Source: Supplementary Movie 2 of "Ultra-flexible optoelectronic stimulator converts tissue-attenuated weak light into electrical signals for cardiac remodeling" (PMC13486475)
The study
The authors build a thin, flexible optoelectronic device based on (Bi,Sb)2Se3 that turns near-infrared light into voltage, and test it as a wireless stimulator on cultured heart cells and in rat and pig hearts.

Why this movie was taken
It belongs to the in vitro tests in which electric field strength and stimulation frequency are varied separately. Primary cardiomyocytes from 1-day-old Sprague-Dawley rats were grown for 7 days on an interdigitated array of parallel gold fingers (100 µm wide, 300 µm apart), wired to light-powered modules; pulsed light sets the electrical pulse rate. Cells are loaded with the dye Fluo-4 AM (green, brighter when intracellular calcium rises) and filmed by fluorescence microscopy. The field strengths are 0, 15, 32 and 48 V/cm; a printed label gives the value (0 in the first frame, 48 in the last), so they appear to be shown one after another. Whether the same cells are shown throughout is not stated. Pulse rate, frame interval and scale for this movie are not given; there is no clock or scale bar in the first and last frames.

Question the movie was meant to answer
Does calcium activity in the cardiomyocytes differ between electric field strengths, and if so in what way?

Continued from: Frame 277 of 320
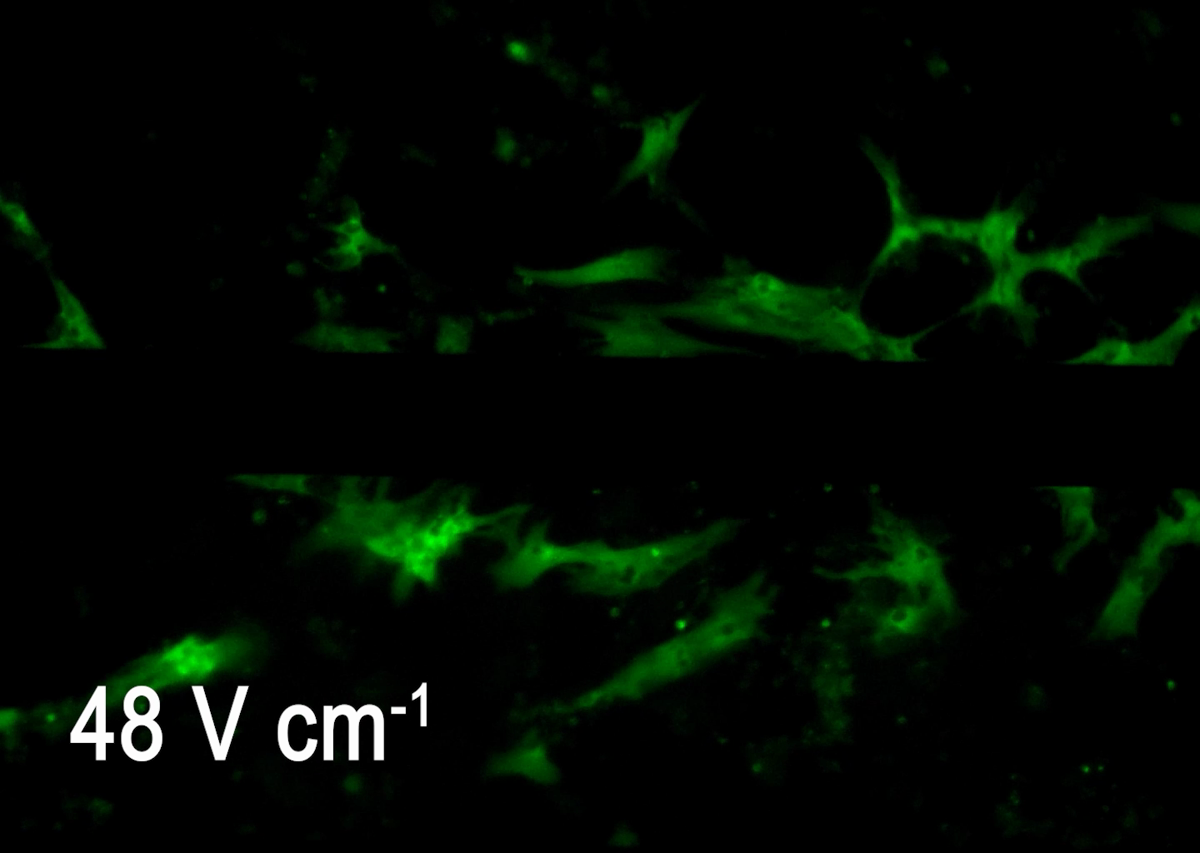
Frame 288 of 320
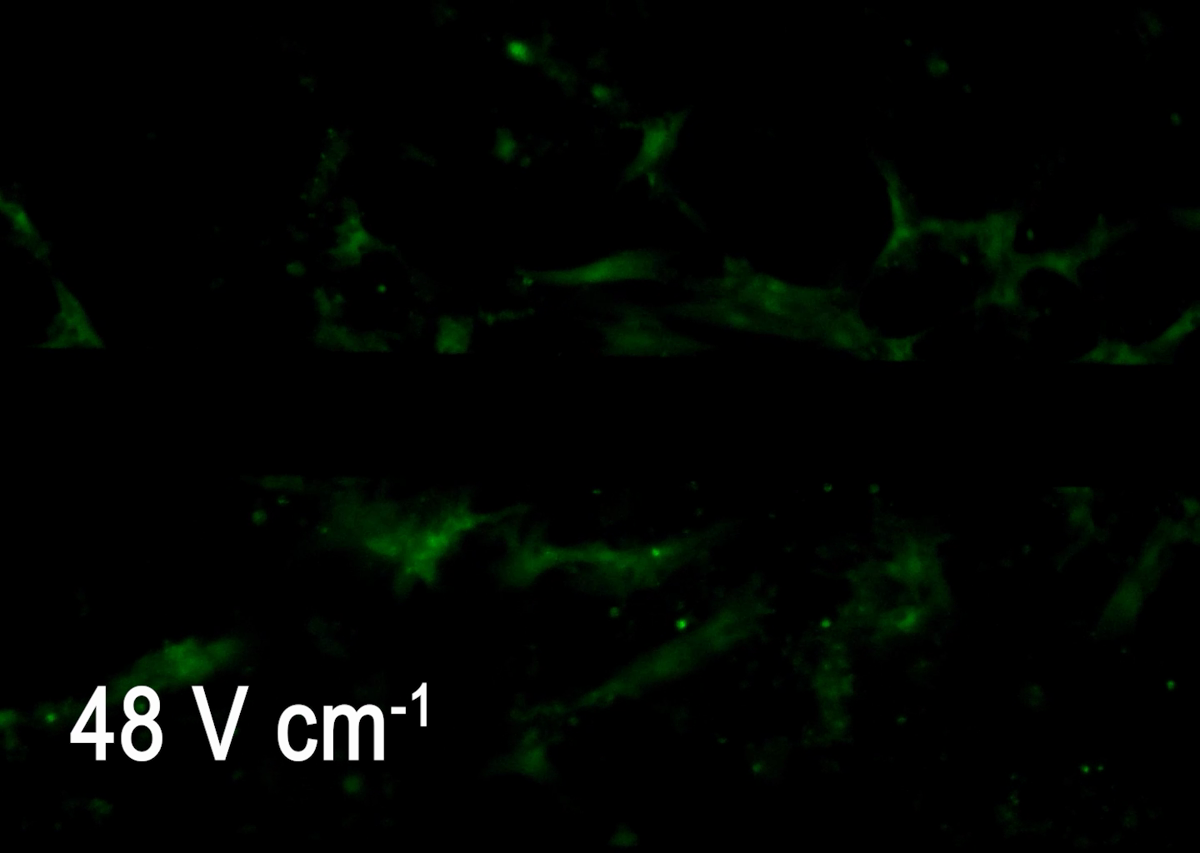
The cardiomyocytes at 48 V/cm fire twice more before calcium returns to rest. Fluo-4 falls after frame 277 and rebounds at 280 on both sides of the strip, a second beat about 3 frames after the last. It is lower by 283, then jumps at 284 in nearly all spread cells. By 288 it has dropped again while the compact spots hold nearly steady, so removal is probably by SERCA and sodium-calcium exchange as before.

Most early and late responders rise within the same frame at 284, but the cells at the far end keep rising into 285, so some spread along the strip remains visible. If crossing the field takes a good part of a frame, some beats would look simultaneous simply because of when the frame was taken. The elongated cell farther from the strip brightens separately at 281 and rises ahead of the others at 283, so it probably keeps a partly independent rhythm or couples weakly.

Shared upstrokes at 277, 280 and 284 form another close group like the triplet at 251–257. Short bursts separated by rest fit both, perhaps from grouped pulses, intrinsic bursting or re-entry.

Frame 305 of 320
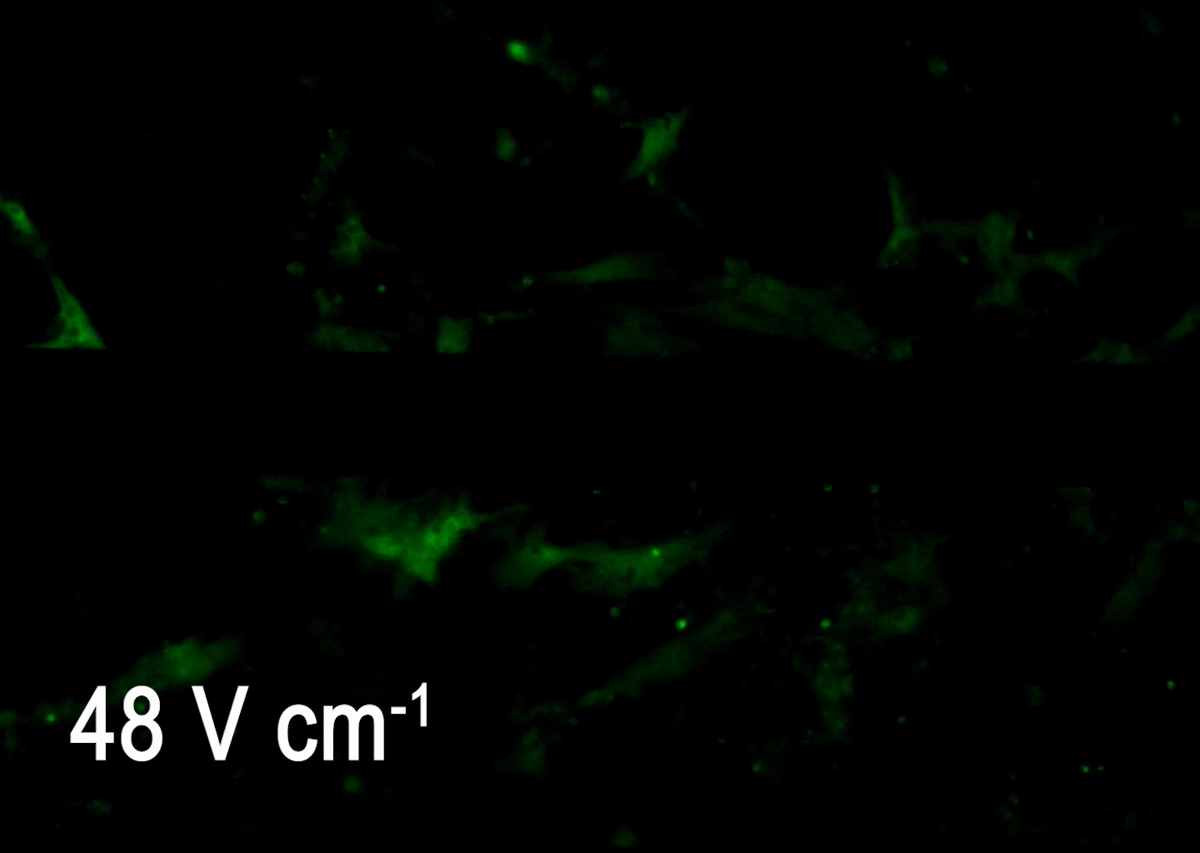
The cardiomyocytes at 48 V/cm keep firing shared calcium transients, two complete ones and the start of another. The triangular cell brightens at frame 289 and the elongated cell at 290, before Fluo-4 jumps across both sides of the strip at 291. A second beat rises from only partial clearing, first in the lower-edge and triangular cells at 296, then at the far end at 297, and the signal falls to near rest by 302–304. At the shorter gap, cells refire before SERCA and sodium-calcium exchange finish removing calcium; the later deeper fall argues against progressive overload.

By 305 the triangular cell rises sharply and those along the strip's lower edge part-way, while the small branched cell, long cell, broad sheet and large branched cell remain dim. This repeats the order at 249–250 and 276. Local firing ahead of the field, as at 289, shows that the triangular cell can start without immediately carrying the others.

The gaps since 284 are about 7, 5 and 9 frames. The rhythm is therefore irregular, unlike the even beating at 15 and 32 V/cm. That is not what steady one-to-one pacing would give, though failed captures, premature beats or an unsteady pulse train could produce it.

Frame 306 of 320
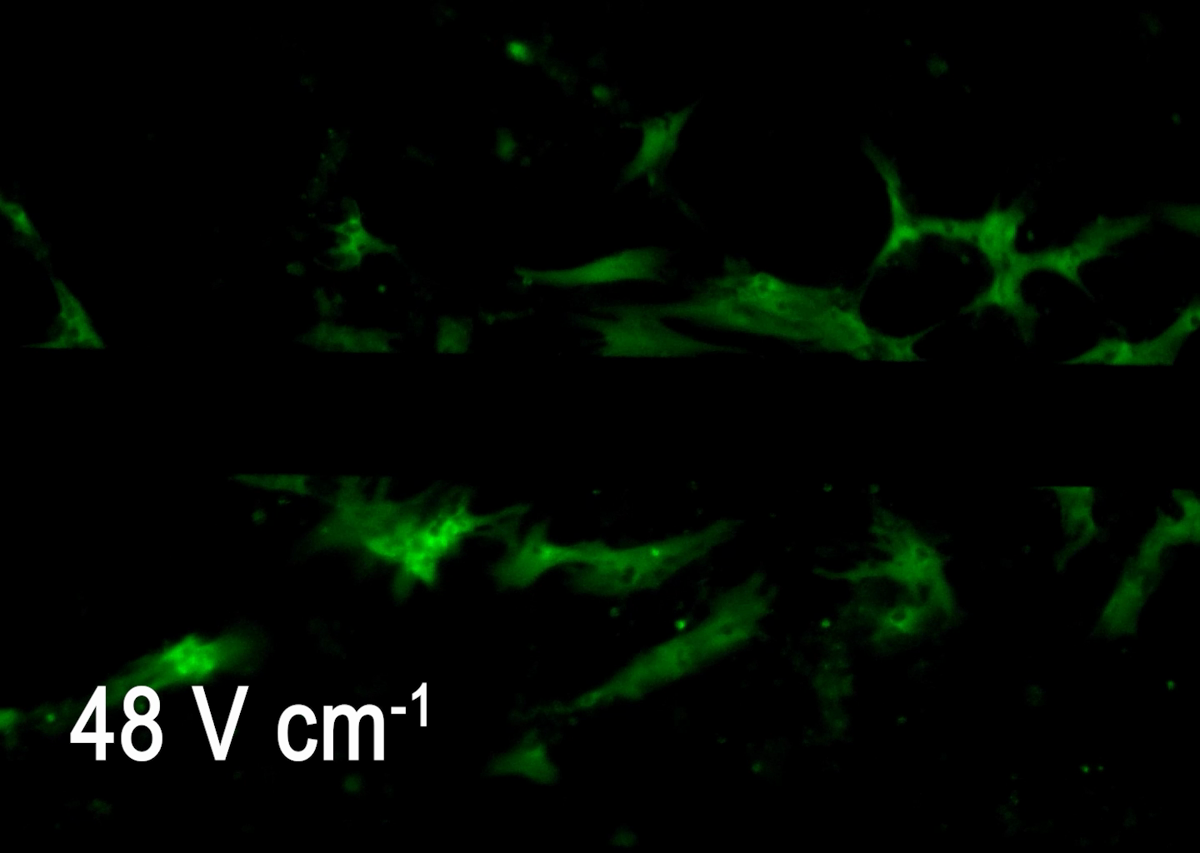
The cardiomyocytes complete this 48 V/cm beat, with the late group again firing one frame after the early group. The long cell, broad sheet and large branched cell light up, as do cells toward that end across the strip. The triangular cell dips slightly, already past its peak, while the lower-edge cells keep rising and the small branched cell and the elongated cell farther from the strip fire with the late group.

Sharing this order across both sides of the gold finger fits a wave entering from the same end each time, probably through gap junctions. The thin process between sheet and branched cell lights again, as a possible bridge. If crossing takes a sizeable part of a frame, some beats would be caught mid-spread and others, as at 284, would seem almost simultaneous. Staggered camera readout along the finger would produce the same pattern, so conduction is not proven.

Dark ovals rimmed by signal reappear in newly firing cells. They come back whenever calcium is high, so they may mark nuclei with a smaller calcium rise, or structures that hold less dye, as well as a nuclear lag.

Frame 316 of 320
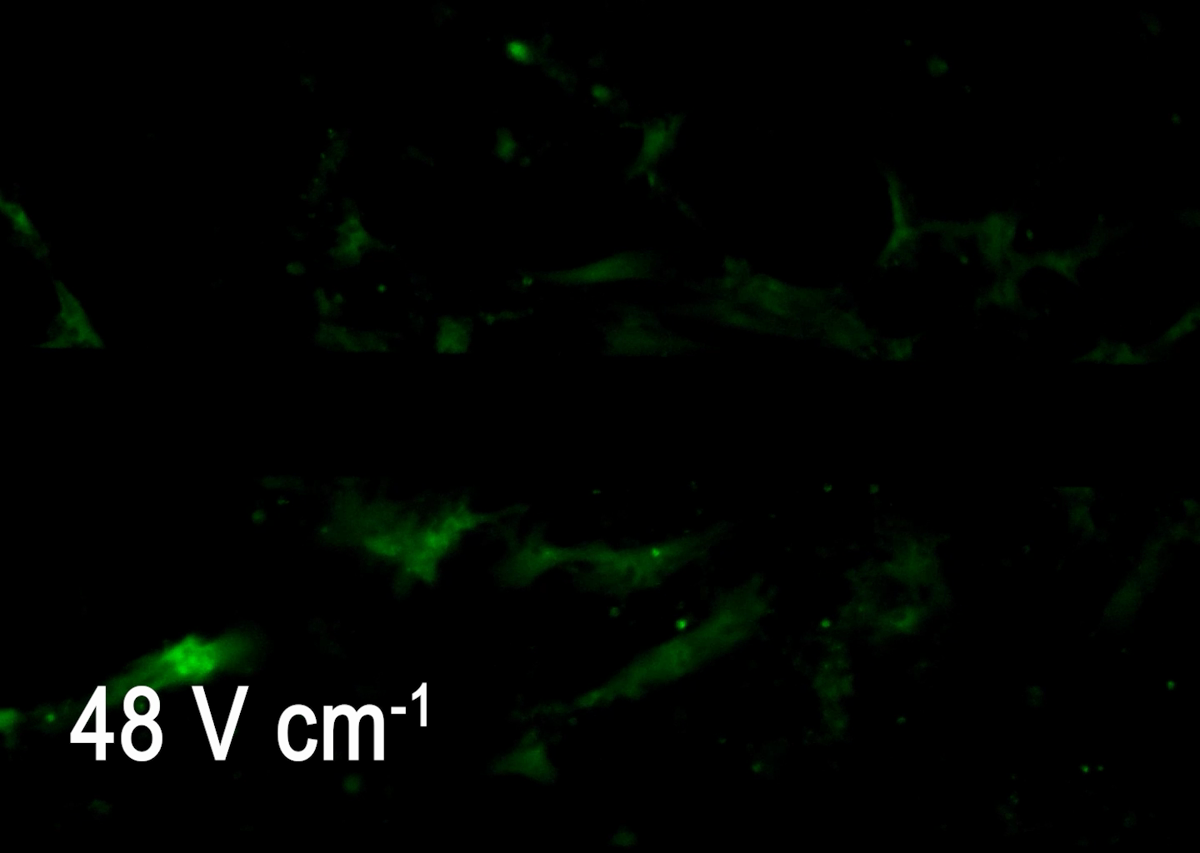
The cardiomyocytes beat once more at 48 V/cm before clearing calcium. Fluo-4 dips by frame 308, rebounds at 309 in early and late responders, including the cells at the far end, then falls to near rest by 313–314, while the compact spots hold steady. A second release about 3 frames after the first, on unfinished clearance, explains this and repeats the close pairing seen at 251–254 and 277–280.

Activity then resumes locally. The triangular cell brightens at 314 and starts to fade while most others stay dim, as it did at 261 and 289, so its release does not always carry to the field. By 316 the elongated cell farther from the strip is strongly lit and the oblique cell beyond the strip's lower edge is brightening, but the long cell, broad sheet and large branched cell remain near rest. This lag after the triangular cell exceeds the earlier one-frame delay, so a fixed camera-readout delay cannot explain it all. Weak coupling, slow conduction or independent automaticity could. Even at this field, then, not every local upstroke shows simultaneous capture; whether the late cells will follow is unresolved here.

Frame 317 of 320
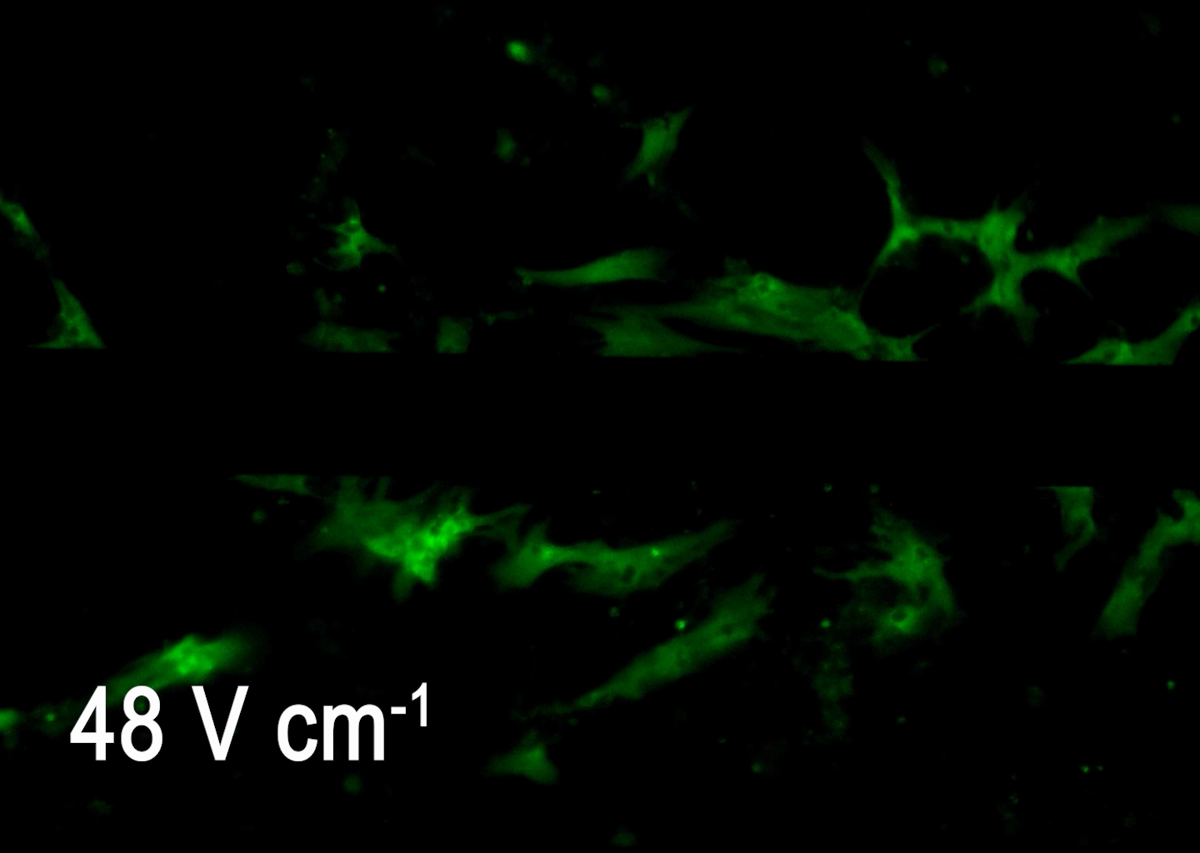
The remaining cardiomyocytes follow: nearly all the cells at 48 V/cm now fire, so the local activity at 316 becomes a transient shared across the field. Fluo-4 jumps within one frame in the long cell, broad sheet and large branched cell, in the cells toward that end on both sides of the gold finger, and in the cells along the strip's lower edge. The triangular cell brightens again, having fired alone at 314, while the elongated cell farther out dims slightly, already past its peak.

The order therefore differs from 250, 276 and 305. The lower-edge cells now fire in the same frame as the long cell and sheet rather than a frame before, and the elongated cell leads, whereas at 277 and 306 it fired with the late group. It may have its own automaticity or only weak coupling, and here it could have started the beat. That shifting order is hard to explain by camera readout alone, and it suggests more than one possible starting site near the same end of the field.

Dark ovals with bright rims reappear in the newly firing cells, as before. Capture by the pulse remains unproven.

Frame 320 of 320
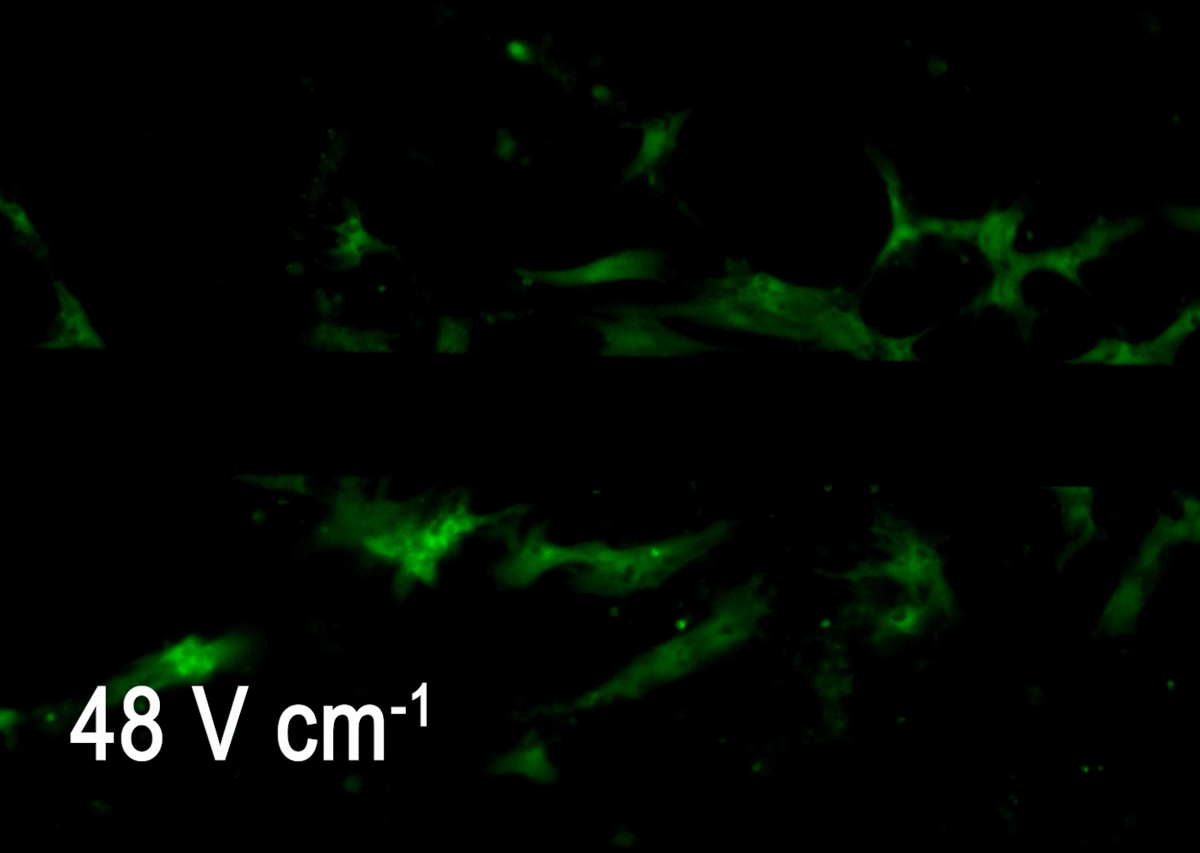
The cardiomyocytes begin clearing the shared 48 V/cm transient, then fire again before reaching rest. Fluo-4 falls through frame 319 in early and late groups, then rises at 320 on both sides of the gold finger, most clearly in the elongated cell, the large branched cell and those along the strip's lower edge. The compact spots hold steady, so a change in illumination is unlikely. Renewed sarcoplasmic reticulum release on top of unfinished SERCA and exchanger clearance explains the rebound, which comes 3 frames after the last beat like several before it, though the movie ends before its decay. The far-end cells rise least, so they may still be lagging.

Across four clips of nearly equal length, shared transients number 5 at 0 V/cm, 9 at 15, 13 at 32 and 12 at 48. Their mean spacing shortens from about 15 to 8 to 5.6 frames and then stops shortening. At 48 V/cm the beats come in close groups and rests, with gaps from 3 to 20 frames, whereas the other clips are regular. Regular spontaneous beating at 0 V/cm, different cells in each clip and unknown pulse timing leave a field effect suggested, but not proven.

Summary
Neonatal rat cardiomyocytes fire repeated, shared calcium transients in all four clips: in such cells, depolarisation opens L-type channels, entering calcium triggers sarcoplasmic reticulum release, and SERCA and sodium-calcium exchange restore rest. Fluo-4 reports this cycle; membrane voltage and contraction were not measured. After a title card stating double speed (frames 1–21), the cells at 0 V/cm (22–96) beat spontaneously and regularly at 30, 44, 59–60, 75 and 91. At 15 V/cm (97–171), in other cells, nine transients come about 8 frames apart, from 100 to 167. At 32 V/cm (172–246), again in other cells, thirteen follow every 5.6 frames from 176 to 243, after one already declining at 172. At 48 V/cm (247–320) twelve come irregularly: 250–251, 254, 257, then a long rest, 276–277, 280, 284, 291, 296–297, 305–306, 309, 317 and 320. Calcium repeatedly falls to near rest (268, 302–304, 313), which argues against sustained overload or gross membrane damage.

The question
Calcium activity does differ between the clips. Over nearly equal lengths there are 5, 9, 13 and 12 shared transients at 0, 15, 32 and 48 V/cm, so their rate rises with field up to 32 V/cm and then levels off. The 48 V/cm cells have the shortest gaps, about 3 frames, but also rests of up to 20, and their rhythm is the only clearly irregular one. Half-decay does not shorten between 0 and 32 V/cm as the interval does, so different playback speeds are unlikely to explain the faster beating. The cause is not settled. Cells change at 97, 172 and 247, so brightness cannot be compared and different cultures could have different natural rates. Culture at 0 V/cm already beats regularly, and pulse times are not shown. A field effect is suggested, but neither capture by the pulse nor a threshold is shown. Paced neonatal cultures elsewhere followed pulses at 5 V/cm and returned to their own rhythm afterwards (PMC3614864), so all three fields could in principle pace.

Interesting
1. Some cells repeatedly lead. At 48 V/cm the triangular cell rises first, then the lower-edge cells, then the long cell, sheet and branched cell a frame later (249–251, 276–277, 305–306). It also fires without immediate followers at 261, 289 and 314, and at 316–317 the elongated cell leads instead. Leaders also recur at 15 V/cm (158, 166) and 32 V/cm (181, 203, 214). This could mean gap-junctional spread from preferred sites rather than simultaneous capture. I am confident of the order, moderately of the cause. Test with fast voltage imaging, global shutter and a gap-junction blocker.

2. Intervals at 15 and 32 V/cm stand close to 3:2. If one pulse train drove both, this would fit capture of every third and every second pulse, but the 48 V/cm beats do not clearly fall on that grid, and separate intrinsic rates could give the same ratio. Confidence is low. Test by recording light pulses with calcium while stepping the field in the same cells.

3. The 48 V/cm cells refire before full clearance in close groups (251–257, 277–284, 306–309, 317–320) separated by rests. This could mean bursting, premature beats, re-entry or intermittent capture. I am sure of the irregularity, but not its cause. Test by switching the pulses off and on within one recording.

4. Dark ovals with bright rims appear when calcium rises at 48 V/cm (251, 277, 306), but they stay dark for frames while calcium remains high, so a brief nuclear lag is not enough to explain them. Nuclei with a smaller rise or dye-excluding structures fit as well; nuclear transients are slower in paced neonatal myocytes (PMC4405540). Confidence is low. Test with a nuclear stain and a nucleus-targeted calcium indicator.

